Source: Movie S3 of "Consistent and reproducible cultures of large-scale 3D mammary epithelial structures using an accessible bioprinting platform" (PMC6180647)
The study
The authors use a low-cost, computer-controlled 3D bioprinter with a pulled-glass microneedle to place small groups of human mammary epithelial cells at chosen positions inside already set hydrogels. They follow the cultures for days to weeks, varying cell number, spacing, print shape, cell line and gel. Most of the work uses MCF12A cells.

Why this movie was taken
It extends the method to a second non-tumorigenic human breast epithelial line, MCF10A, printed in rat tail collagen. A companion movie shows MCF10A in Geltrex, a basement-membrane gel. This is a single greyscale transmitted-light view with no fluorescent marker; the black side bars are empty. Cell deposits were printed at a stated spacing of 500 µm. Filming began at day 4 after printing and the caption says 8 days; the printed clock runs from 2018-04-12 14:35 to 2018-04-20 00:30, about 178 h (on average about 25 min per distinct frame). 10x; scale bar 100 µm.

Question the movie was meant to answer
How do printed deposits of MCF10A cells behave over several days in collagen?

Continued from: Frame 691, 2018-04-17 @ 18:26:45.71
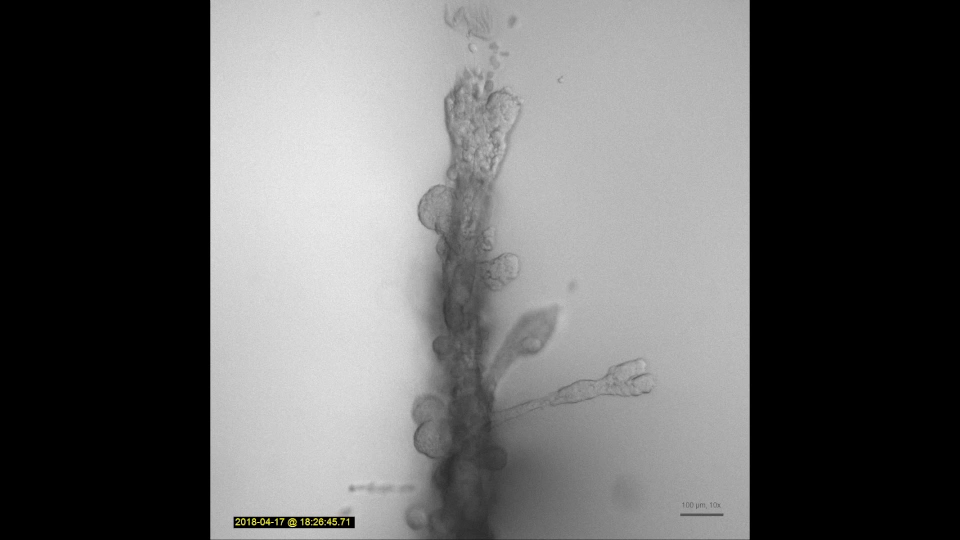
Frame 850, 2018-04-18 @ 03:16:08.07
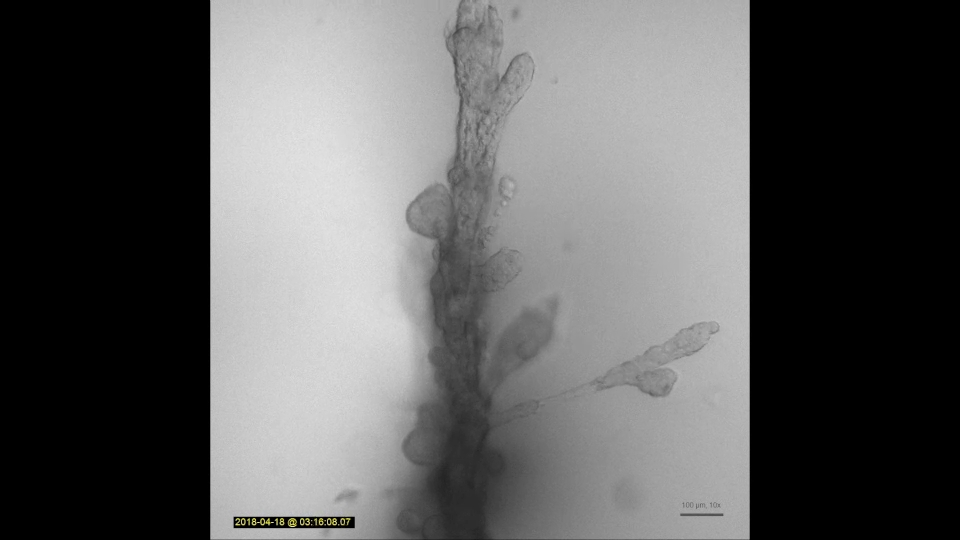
The MCF10A cord's end is an actively invading front, which settles my last note's doubt: it is not a broken cord recoiling. Over 8.8 h the broad tip advances at least 170 µm, reaching and passing the streaked patch. From about 21:30 it splits, and its lagging side first narrows to a spike, then fills into a blunt finger. Behind it the flare slims, so cells are probably moving forward, with leaders gripping collagen and junctions towing followers.

The side branch shows true bifurcation with unequal daughters: one lobe gains about 190 µm (22 µm/h) and elongates, while the other gains roughly 55 µm and stays rounded, perhaps lacking strong leaders. The stalk first fills with cells, then empties almost to a thread as the head pulls ahead. A small group left behind at about 00:35 moves outward along that thread at roughly 55 µm/h and rejoins the head by about 02:35, while more cells enter at the base. So the branch is supplied by cells streaming along its stalk, and migration outpaces the proliferation I had suggested behind it.

The round buds mostly hold, and the teardrop's tip extends and withdraws a fine point. Nearby, a small cell group leaves the cord's flank after 22:56, trailing cells, through migration or shedding.

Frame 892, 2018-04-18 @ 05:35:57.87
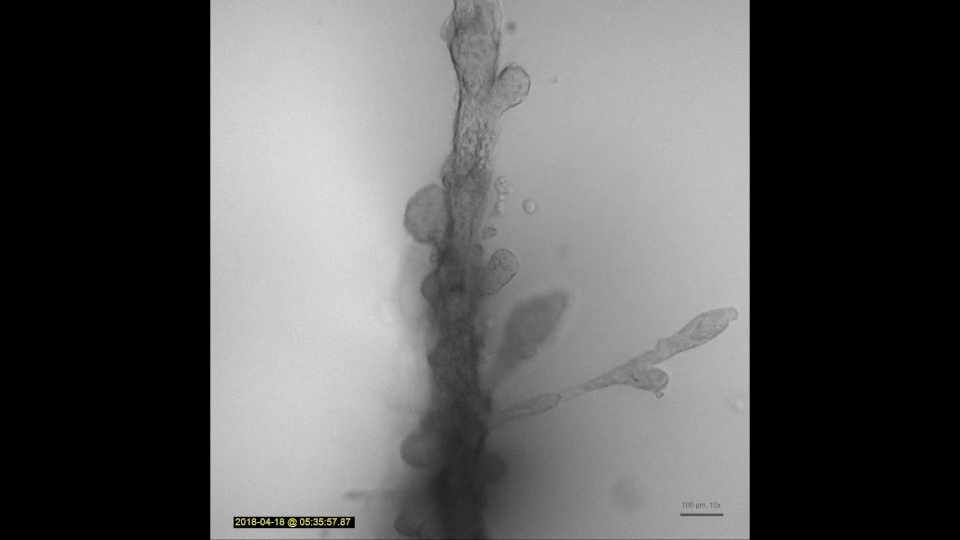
The MCF10A tissue keeps feeding its longest branch, and the stalk I described as thinning is being refilled. The longer lobe gains another 50 µm or so at about 23 µm/h, matching its earlier pace, while a second multicellular group advances along the stalk from the cord at much the same speed. The bare thread between them shortens from roughly 140 to 60 µm. Followers probably exploit collagen already aligned or opened by the head. The daughters grow more unequal: the shorter lobe draws in by about 20 µm and ends in small bumps.

The cord's side finger also loses ground, shortening roughly 25 µm and rounding into a bulb, probably because cortical tension wins as leader traction weakens. The teardrop's fine point fills out into a broader tip, about 35 µm farther out, and its round profile now looks more like an overlapping bud than a lumen, though defocus limits this.

By the flank, one rounded cell leaves its group and moves steadily outward at about 25 µm/h, favouring migration over passive shedding.

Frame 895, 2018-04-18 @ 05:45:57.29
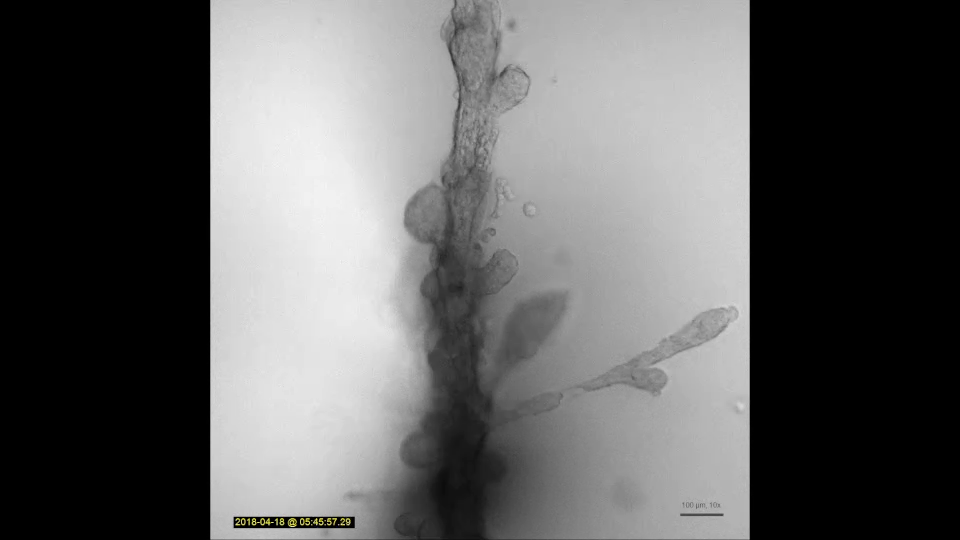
The MCF10A tissue stays in the same state over these ten minutes, too short for collective invasion to reshape it. The cord and its large buds keep their outlines. The cord looks darker because illumination and focus changed, so this is not evidence of added cells.

The longer lobe's tip and the follower group on the stalk each shift outward by only a few micrometres. That is about what their earlier 20–25 µm/h would predict, but close to what a focus change could produce, so it is compatible with continued feeding of the branch rather than proof of it. The bare thread between them persists.

The shorter lobe's small terminal bumps are less distinct and its end looks smoother, perhaps because cortical tension is drawing in weak protrusions, though defocus may contribute. By the flank, the rounded cell shifts about 7 µm, mostly along the cord rather than away from it. Neighbouring cells shift similarly, so this step alone doesn't strengthen the case for its active migration.

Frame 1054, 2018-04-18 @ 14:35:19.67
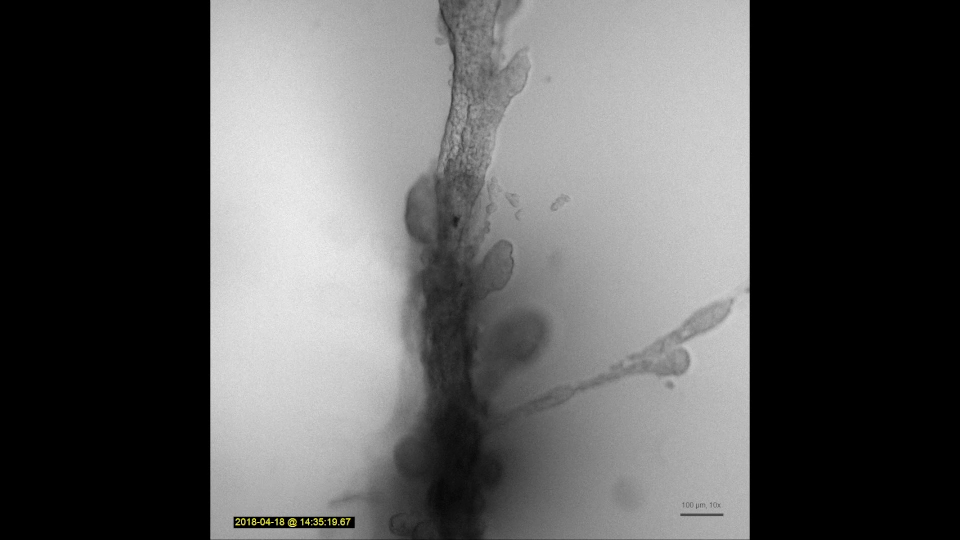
The MCF10A branch now advances by replacing its head. The original longer lobe keeps moving outward but thins behind itself to a thread, then leaves view by about 13:00. Meanwhile the follower group closes the bare stretch of stalk by about 06:45, and a new blunt limb grows from the fork along the same path, so the long lobe visible now is a second front. After pausing around 10:15–11:35 it gains about 135 µm in 3 h, roughly twice the earlier pace. Collagen aligned by the first head probably eases its passage, and the thread may be cell processes or strained matrix.

The main cord carries material forward as well: a small dark body, perhaps dead cells or debris, moves about 160 µm along it toward the upper outgrowths, at close to 20 µm/h from about 07:00, while the large bud beside it stays put.

The shorter lobe gains about 60 µm, so my suggestion that it lacked strong leaders was too firm. Buds switch state too: the teardrop withdraws its point and rounds up, probably under cortical tension, whereas an upper round bud sprouts pointed processes around 13:05 and becomes a tapered outgrowth. By the flank, departing cells meet the rounded cell, then elongated cells move farther out, supporting active migration.

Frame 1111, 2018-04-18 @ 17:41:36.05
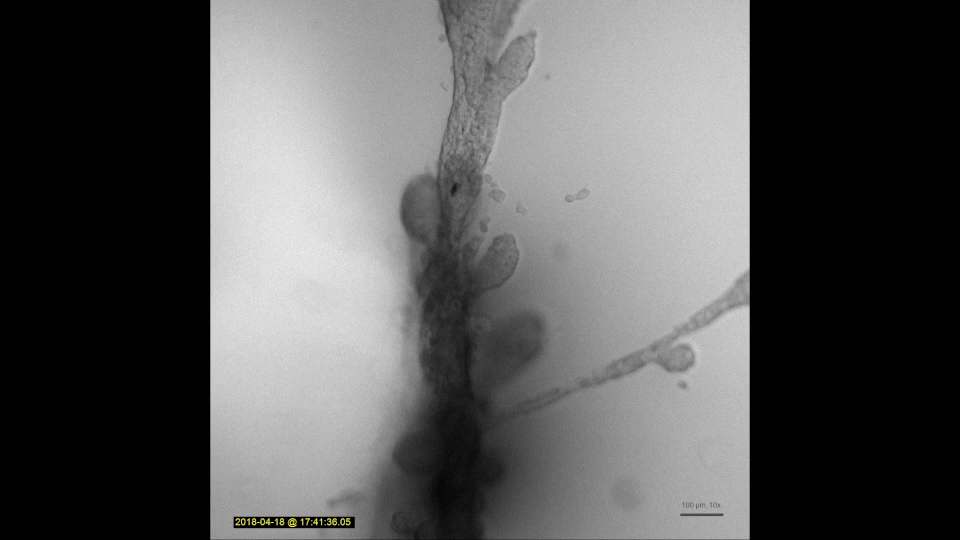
The MCF10A cells are streaming along the branch in waves, so its supply has not ended. A swelling on the stalk, probably another follower group, travels nearly 200 µm toward the fork in 3.1 h, leaving a thinner stalk behind. At roughly 60 µm/h it matches the small group that rejoined the head the night before and exceeds the multicellular follower that came next, perhaps because the collagen is already opened and aligned. The second front keeps advancing and meets the edge of view by about 16:15, while the limb behind it stays multicellular rather than thinning to a thread. The shorter lobe barely advances and rounds into a bulb on a narrow neck, probably under cortical tension.

The main cord keeps flowing too: the dark body moves steadily another 75 µm toward the upper outgrowth while neighbouring buds hold position. Cells probably carry it along internally. The tapered outgrowth gains about 40 µm and fills out. By the flank, the outermost cells move farther away and stretch into a dumbbell of two bodies, either separating partners or dividing.

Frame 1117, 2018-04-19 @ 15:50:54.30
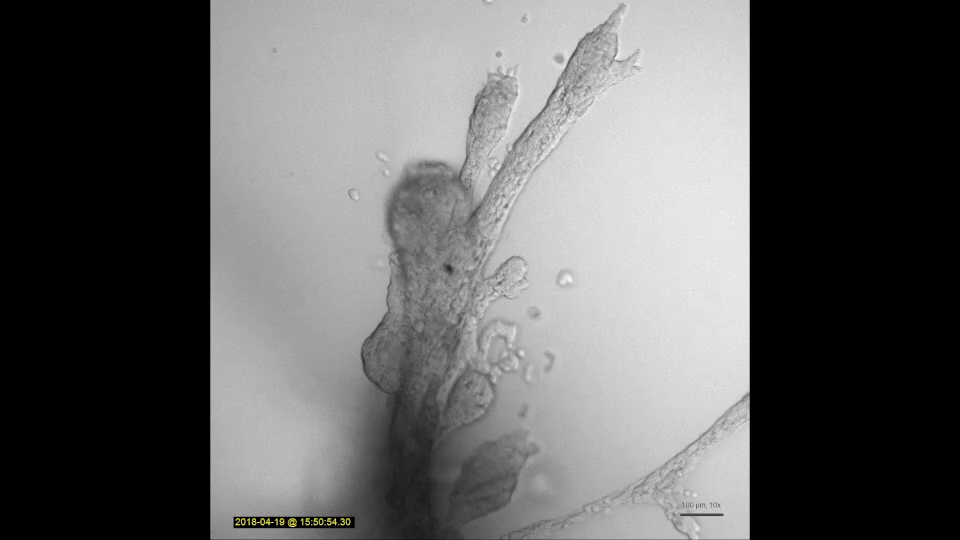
The MCF10A cord carries two long outgrowths after a 22-hour gap in which I can't follow the steps. The matching buds and forked branch identify this as the same tissue in a shifted field; ten minutes into the gap nothing had changed.

Two cohesive outgrowths now leave the upper cord. The longer reaches roughly 600 µm and passes through the place where the tapered outgrowth's tip lay; if it is that outgrowth, it gained about 500 µm, averaging 23 µm/h, near the earlier branch pace, though either outgrowth could be part of the old split front. Both tips bear short spikes, probably leader protrusions gripping collagen.

The upper cord now ends in a broad, rounded mass, and below it is about 190 µm wide. Judged from the buds, the wide cord formerly ran past this end and out of view, so its front has either drawn back into the mass or thinned into one of the outgrowths. The dark body, if the same one, lies about 160 µm farther along relative to the buds, so flow continued but averaged slower.

The teardrop is pointed again and the forked branch's rounded bulb has become a slender limb, so rounding was a reversible pause.

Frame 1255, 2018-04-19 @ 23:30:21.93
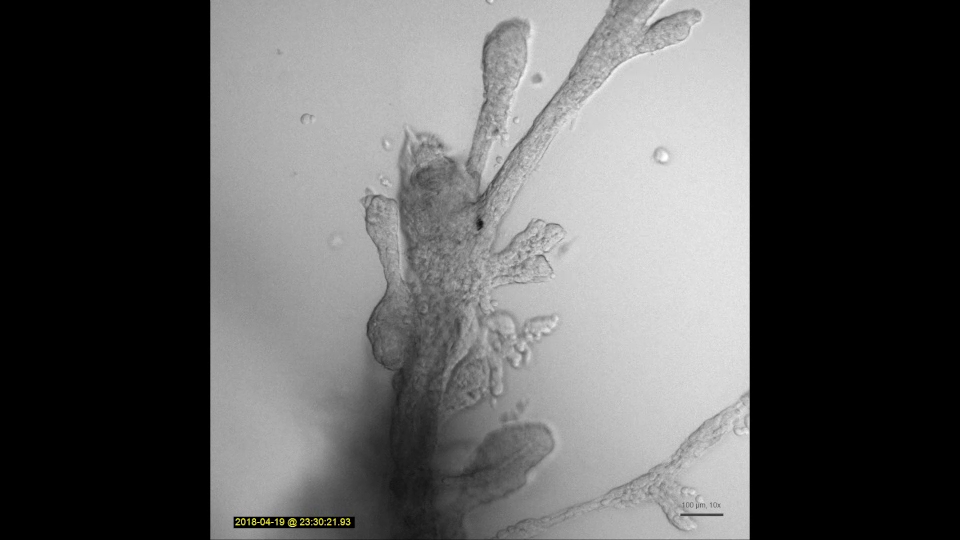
The MCF10A cord is invading from many tips at once, drawing its own cells into the branches. The longest branch's leading tip leaves view by about 18:00; behind it, its side spike advances about 175 µm in 7.7 h (23 µm/h) and fills into a multicellular lobe, while the shaft thins after about 21:00, so export probably exceeds supply. The dark body moves roughly 130 µm from mid-cord to this branch's base, supporting internal flow into it.

The shorter upper outgrowth sends a file of leading cells ahead, fills behind them and rounds up, gaining about 120 µm. A flank bud lengthens and splits from about 19:40 into two lobes, and on the opposite flank a slender limb growing from a round bud extends in a similar way. The cord's rounded end also sprouts a spiked front, so it too resumes probing. Loose cells by the flank now form beaded strands, probably re-adhering, dividing or both.

One rounded single cell travels about 370 µm outward, twice the collective pace, probably by active migration because it needn't tow neighbours, though drift isn't excluded.

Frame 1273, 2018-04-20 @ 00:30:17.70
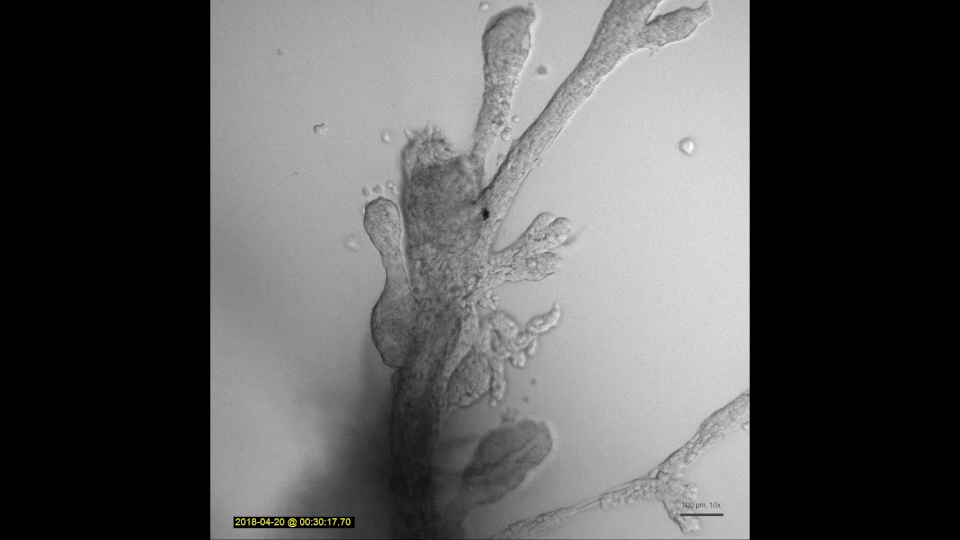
The MCF10A tissue ends the movie still invading, with each tip switching state on its own. Both lobes of the split flank bud gain about 15–20 µm in the hour. The shorter upper outgrowth and the longest branch's side lobe gain roughly 30 µm each and sharpen at one corner, probably where leaders take hold of collagen. The opposite limb instead loses its terminal spikes around midnight and rounds into a bulb, leaving small rounded bodies just ahead. Probably its leaders broke away or died, and cortical tension reshaped the rest.

At the cord's rounded end, one dominant spike gives way to several short ones, suggesting leadership is shared and replaceable. The dark body moves another 25 µm toward the longest branch, so internal flow persists.

The outward-moving single cell covers about 60 µm while other lone cells differ in speed and direction, making uniform drift unlikely. In collagen, then, the printed tissue becomes a branching cord that remains dynamic; its tips have not settled into rounded acini, but transmitted light can't show how many of its cells still divide.

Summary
MCF10A cells combine cell–cell adhesion, collagen-gripping protrusions and probably actomyosin tension to turn separate deposits into a branching cord. From 12 April 14:35, the deposits send out mainly axial strands that touch, withdraw or hand a cell to the neighbour. By 11:32 on 13 April one link has thickened over hours into a nearly continuous column as its two cores draw closer. In another stretch, from 13:09 to 21:28, whole deposits converge at about 45 µm/h. In a partly joined cord seen on 14 April, a multicellular front closes the remaining 180 µm gap by 00:30 on 15 April.

By 18:26 on 17 April the cord seen is thick, with round buds and a forked branch. Until 20 April 00:30 tips advance, typically at 20–25 µm/h, split, stall and restart, while followers, some at 55–60 µm/h, refill stalks. Proliferation probably supplies bulk, but cells also flow from cord to branches. Gaps of 19, 62 and 22 h, an 80-min one on 13 April, and field changes mean these stages don't follow one site throughout.

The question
In collagen, the deposits don't remain separate clusters or settle into rounded acini. They invade, converge and join along the print line, then form a thick cord that buds and branches away from it. The movie answers this clearly for overall behaviour: compare 12 April 14:35, 15 April 00:30 and 20 April 00:30. The companion Geltrex movie looks quite different: by 17 April its deposits are lobed, rounded masses, roughly 350–470 µm across, that expand until two touch, without strands or branches. Published gels agree: MCF10A made mostly ducts in collagen and mostly acini with 50% Matrigel, and grew more slowly in collagen (PMC3972096).

It answers only partly how this happens. The thickening from bridged deposits to budded cord falls in the 62 h gap, and junctions, lumens, polarity, division and collagen tension aren't labelled. With one culture per gel, and much smaller deposits at the start in Geltrex, the pair supports but doesn't prove that the gel sets the form.

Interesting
1. On 13 April a fourth deposit follows converging neighbours at 450–470 µm spacing without a visible cell bridge, while nearby stray cells move much less. Strained collagen may tow it (moderate confidence; independent migration remains possible). Embedded beads, collagen reflection imaging, cutting the gap matrix and myosin inhibition would test this.

2. On 18 April followers repeatedly travel along a thinned stalk and a second front advances along the first's path; on 18 and 19 April a dark body moves along the cord to a branch base while neighbouring buds stay nearly still. Branches may be fed by waves of migration along conditioned collagen. The refilling is clear, the mechanism less so. Photoconverting cord cells, with and without blocking division, would separate flow from proliferation.

3. Tips round up and re-sharpen independently, so rounding can be a pause. Leader adhesion may compete with cortical tension (switching clear, cause a guess). F-actin and myosin reporters, leader-cell ablation and integrin blockade would test this.

